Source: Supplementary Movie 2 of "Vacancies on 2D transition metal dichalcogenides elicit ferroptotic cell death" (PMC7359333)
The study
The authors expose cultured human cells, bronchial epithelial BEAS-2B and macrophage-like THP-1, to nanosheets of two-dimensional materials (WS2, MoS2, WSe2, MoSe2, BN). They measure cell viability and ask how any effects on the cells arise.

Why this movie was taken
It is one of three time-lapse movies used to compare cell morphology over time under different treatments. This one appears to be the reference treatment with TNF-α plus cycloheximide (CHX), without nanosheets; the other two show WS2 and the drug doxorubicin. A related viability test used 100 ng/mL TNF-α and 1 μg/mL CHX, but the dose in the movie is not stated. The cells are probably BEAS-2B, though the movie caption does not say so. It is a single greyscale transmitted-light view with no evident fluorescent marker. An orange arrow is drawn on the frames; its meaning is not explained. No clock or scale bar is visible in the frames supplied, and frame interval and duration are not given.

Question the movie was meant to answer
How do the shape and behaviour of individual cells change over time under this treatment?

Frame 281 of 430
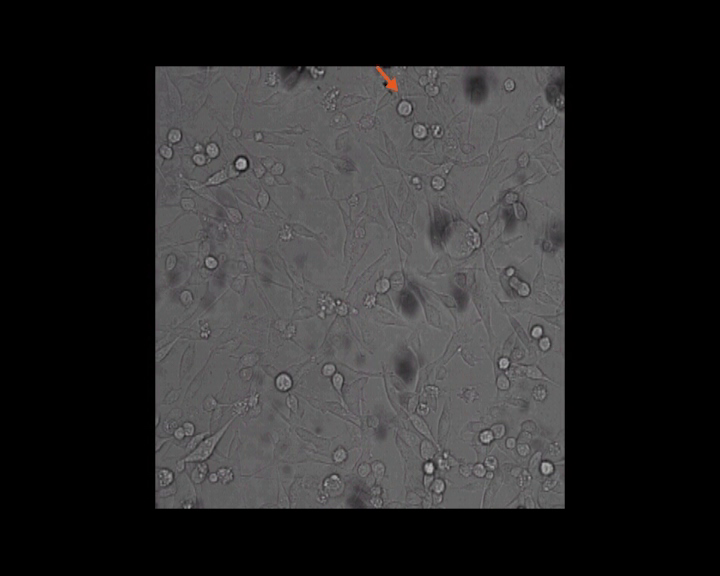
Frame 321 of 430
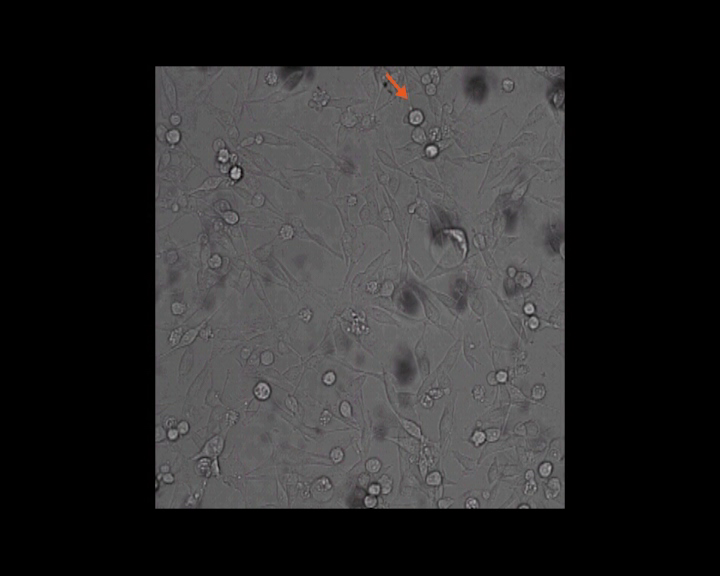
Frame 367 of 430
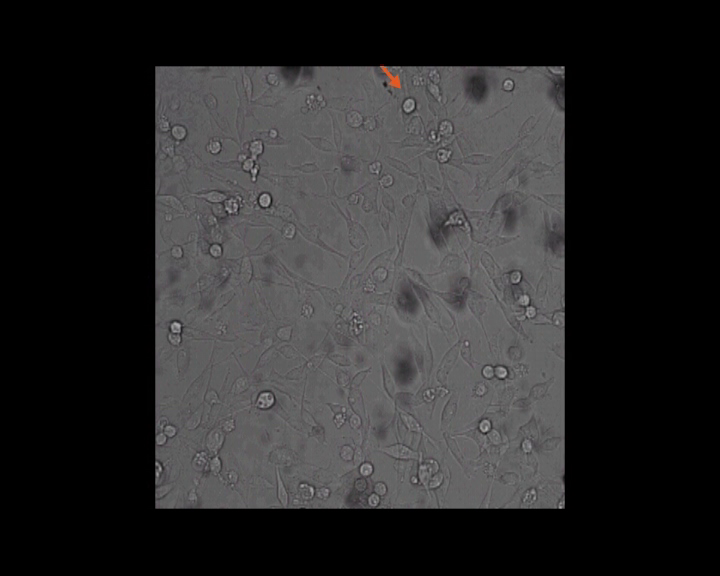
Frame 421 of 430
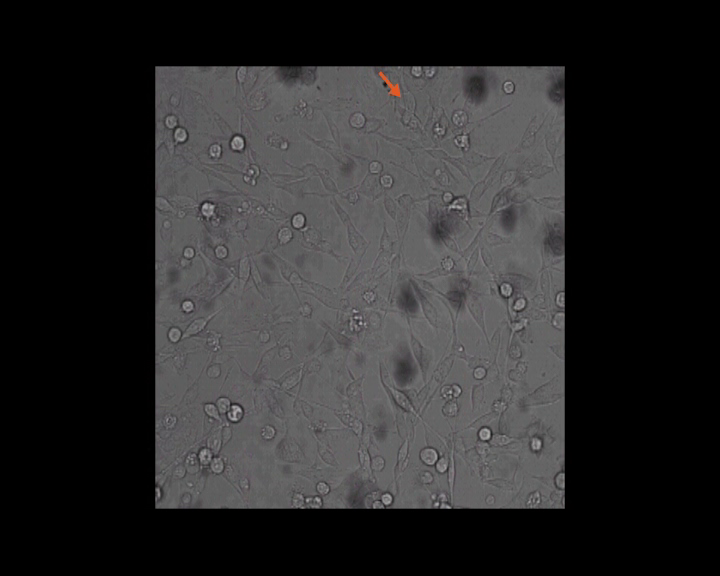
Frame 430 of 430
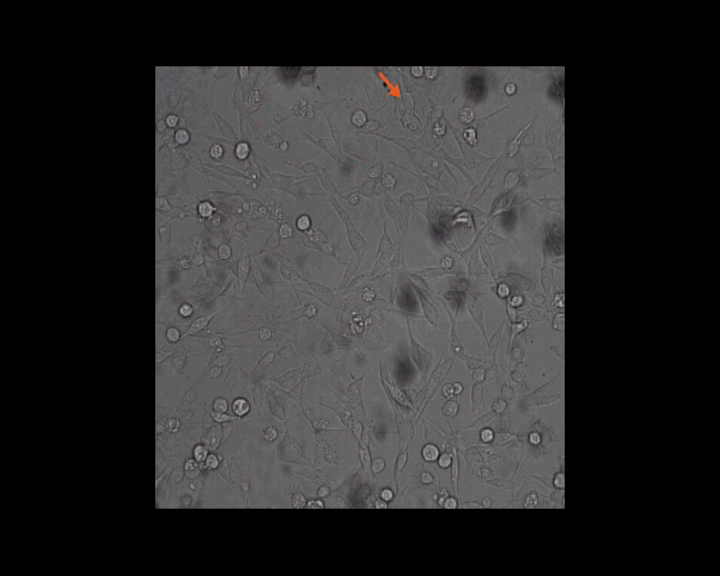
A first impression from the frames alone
Two adjacent bleb rosettes smooth into refractile spheres together, then both change again. Frames: two touching bodies are fairly round at 367 and full rosettes at 380, 393 and 405. At 417 and 421 two smooth, sharp-rimmed spheres sit in almost exactly the same places. By 430 the upper has paled and the lower is scalloped. Note 19 called the lower cell 'probably starting execution', but the earlier sheets suggest it had already blebbed. Other rosettes in view stay lobed at 417, so a focus or medium change is a poor explanation. Knowledge: apoptotic blebs can retract while the actomyosin cortex still works. Inference: the pair may be sisters, or share a bridge or local signal that synchronises contraction. Reversible blebbing without commitment is also possible. Two new cells drifting over the rosettes within 12 frames is less likely but not excluded.

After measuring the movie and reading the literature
Blebbing cells smooth over, then change again
Two touching cells in a culture labelled as treated to die boil with surface bubbles, become smooth balls within a few frames of each other, and then one begins to flatten while the other bubbles mildly again; their later fate is not filmed.

What is untested comes first. There is no clock, reporter, untreated movie or filming after frame 430, and I made no full-field census. Cell viability, the cause of the change and the odds of coincidence therefore remain open.

The observation itself holds, in 2 of 2 cells. The upper cell is spread until about frame 322, blebs until about 414, is smooth at 417-421, then takes straight sides, flattens and pales. The lower is a disc, a sphere at 364-373, a rosette from about 375 to 408, smooth from about 412-415, and scalloped from 423. Edge unevenness falls from 0.92 to 0.33 in the lower cell, then rises to 0.59; in the upper it falls from 0.87 to 0.39. Steady sharpness and position, and continuous shape change, argue against focus change or incoming cells. The measure is imperfect: one smooth control failed, the rosette control has a weak rim and dips in some frames, and an earlier metric set did not work. The single frames carry the case.

The interpretation holds in part. Smoothing is not peculiar to the pair: of 10 lobed cells or clusters followed by eye, 4 smoothed and stayed smooth for several frames, including the pair; 4 did not, 1 alternated and 1 was unclear. The sample was not random. Only 2 of the 4 went on to flatten or elongate. In the doxorubicin movie 0 of 3 smoothed, but with these numbers the difference is not significant (p about 0.29). The WS2 movie was not testable from the frames viewed.

Synchrony through kinship or a bridge is not supported. No division is seen in 316-364, the cells meet from separate positions, and they start blebbing about 50 frames apart. They smooth 3-5 frames apart, but a distant rosette smooths at nearly the same time. A local signal cannot be tested from one pair.

I favour reversible blebbing by rounded cells that can still retract their blebs (about 65%). Late swelling of the upper cell is the main rival: the treatment leaves about 20% viability at 48 h, and the movie ends as the cell pales.

The source paper uses this movie as a necrosis reference in one sentence and does not describe the behaviour in the passages read; Fig. 1d gives viability only. Recovery from blebbing after toxin washout is already known (review), and rounded cells can store surplus surface as blebs. What remains new is this instance, of modest interest as a caution against reading blebbing as death.

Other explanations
1. Secondary necrosis or terminal swelling, blebs merging into a sphere that fades (about 13%, mainly upper). For: smooth sphere, then paling, and the treatment kills most cells by 48 h (Fig. 1d). Against: straight and concave sides at 424-430; lower blebs again. Needs permeability dye.
2. Shared local signal or contact effect (about 12%). For: smoothing 3-5 frames apart. Against: a distant rosette smooths in nearly the same window, a near one does not. One pair cannot test it.
3. Sisters or bridge (about 5%). No division seen in 316-364; upper comes from a spindle cell, lower rises separately as a disc from about 345-350 and meets upper at about 356-360. Earlier sisterhood and an unseen bridge are untested.
4. Mitotic or post-mitotic blebbing (about 3%): no cleavage seen in the sampled frames 316-430.
5. New cells over the rosettes, or focus change (about 2%): continuous single frames, flat sharpness.
Anastasis (true reversal of caspase-driven death) is a sub-case of the best explanation; no evidence here bears on it.

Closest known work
Nearest opened: PMC10329692 (passages): neuronal lines recover from profound blebbing and shrinkage. Same: blebbing is not a point of no return, in live cells. Differs: ethanol washout, reporters, full recovery shown.
PMC6170572 (passages): anastasis review listing blebbing among reversible events; differs in stimulus and washout.
PMC4807848 (passages): rounding cells store surplus surface as bleb-like protrusions without death; chemical detachment and models.
Abstracts only: PMC4632591 (blebbing as an oscillation), PMC5454083 (ligand-driven blebs lasting at least 90 min), PMC5085711 and PMC10928192 (TNF/CHX and TNF fate).
Left as new: only the instance, in probable BEAS-2B under TNF-alpha/CHX with no washout mentioned; no such paper was found in a limited search.

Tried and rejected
Circular symmetry, angular SD and frame-to-frame change did not separate rosettes from spheres. Sphere B failed as a control and the neighbouring rosette is a weak-rimmed control. The arrowed cell dims at 403-408 and leaves a pale spread or ragged outline; overlap leaves respreading against collapse unresolved, so it is not counted. A lobed cell at frames 10-30 that becomes refractile with attached blebs is ambiguous and not counted. No full-field census was made. In the first submission I said two doxorubicin rosettes; a check also shows a third, smaller lobed body near (428,458), lobed from 231 to 641, now included.

